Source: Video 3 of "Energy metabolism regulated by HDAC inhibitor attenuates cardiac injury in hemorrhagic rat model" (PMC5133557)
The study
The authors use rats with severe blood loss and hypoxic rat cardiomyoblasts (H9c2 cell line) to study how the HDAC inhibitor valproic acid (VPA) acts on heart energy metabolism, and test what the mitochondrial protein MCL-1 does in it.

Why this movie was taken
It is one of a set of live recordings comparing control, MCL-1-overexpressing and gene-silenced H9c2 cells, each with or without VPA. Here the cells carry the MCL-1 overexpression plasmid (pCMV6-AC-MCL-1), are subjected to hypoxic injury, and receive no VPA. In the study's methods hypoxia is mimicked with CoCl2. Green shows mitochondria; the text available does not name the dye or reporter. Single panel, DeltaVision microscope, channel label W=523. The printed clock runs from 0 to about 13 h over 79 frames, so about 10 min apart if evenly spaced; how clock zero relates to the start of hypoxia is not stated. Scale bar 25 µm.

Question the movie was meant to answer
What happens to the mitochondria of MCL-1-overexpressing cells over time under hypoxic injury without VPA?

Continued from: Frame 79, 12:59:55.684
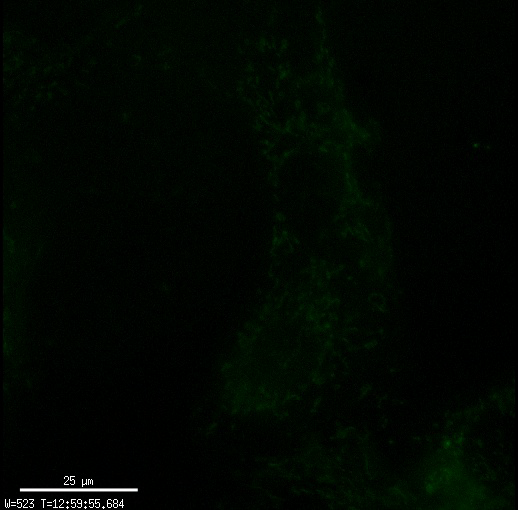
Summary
H9c2 mitochondria fuse, divide and move along the cytoskeleton, so their shape reflects cell-cycle stage and cell shape as well as stress. At 0–2 h, two spread cells carry rods and threads around their nuclei, and these lengthen and shorten locally and reversibly. The central cell rounds up at 2 h 10, forms two lobes by 2 h 40 and has two re-spreading daughters by 3 h, with mitochondria-free centres where nuclei probably re-form. Both daughters inherit abundant mitochondria, mostly capped on the side away from the sister by 3 h 40. The neighbour rounds at 5 h, splits into two bodies by 5 h 40 and has two separating daughters by 6 h 30. The first division's upper daughter migrates and at times shows aligned rods or threads, while its sister turns mostly granular from about 5 h 20, with short threads later. Both remain motile to 13 h, with short, rearranging mitochondria, occasional rings and no sustained swelling or cell-wide collapse. Mitochondrial contrast falls by about 60%, much as in the empty-vector and VPA-treated MCL-1 movies, so bleaching is the likeliest cause.

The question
The movie answers this partly. Mitochondria in these cells begin as rods and threads (0 h), remain organised at 2 h, pass to two daughters (3 h 40), and are mostly short but still distributed around the nuclei at 7 h 20. By 13 h they are dim yet still resolvable, mostly as short pieces. Fading alone shortens the pieces that can be traced, but at matched contrast the longest tenth still exceed only about 1.9 µm at 13 h, against 2.7 µm at 0 h. The shortening is neither steady nor clearly injury-driven, because division, crowding and focus intervene. No followed cell visibly dies. In the companion movies, an empty-vector cell loses its long processes and holds mostly granular mitochondria, an MCL-1-silenced cell contracts into a bright mass near 6 h 10 and is still contracted at 9 h, and MCL-1 cells given VPA keep longer tubules. This order fits protection by MCL-1, but with one field of few cells each it cannot establish it. The unnamed label prevents reading membrane potential, and neither MCL-1 level nor the timing of CoCl2 is shown.

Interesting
First, two cells divide under CoCl2. The cells may retain enough energy and checkpoint competence for mitosis, or the injury may be mild. I am confident about the first division and nearly so about the second, which passes through the same stages with more haze. An MCL-1 cell given VPA also divides, near 11 h, while the main empty-vector cell does not, but this is far too few to compare. Counting mitoses with a histone reporter, with and without CoCl2 and MCL-1, would test this.

Second, the sisters start alike at 4 h but differ from about 5 h 20 to 8 h: at 7 h 20 the longest tenth of pieces exceed 3.5 µm in the upper and 2.1 µm in the lower, and the gap narrows after 9 h. This could reflect unequal inheritance, different fusion rates or simply migration and cell shape. The difference is measurable, but my confidence in any cause is low, with one pair and one focal plane. Z-stacks of many pairs, with photoactivatable matrix GFP to measure fusion, would help.

Third, newborn daughters cap mitochondria on opposite, outward sides at 3 h 40, and the upper then moves in its cap's direction. Centrosome position might organise both the cap and migration. The caps are clear, but the cause is a guess. Centrosome and microtubule markers, plus brief nocodazole after division, would test it.

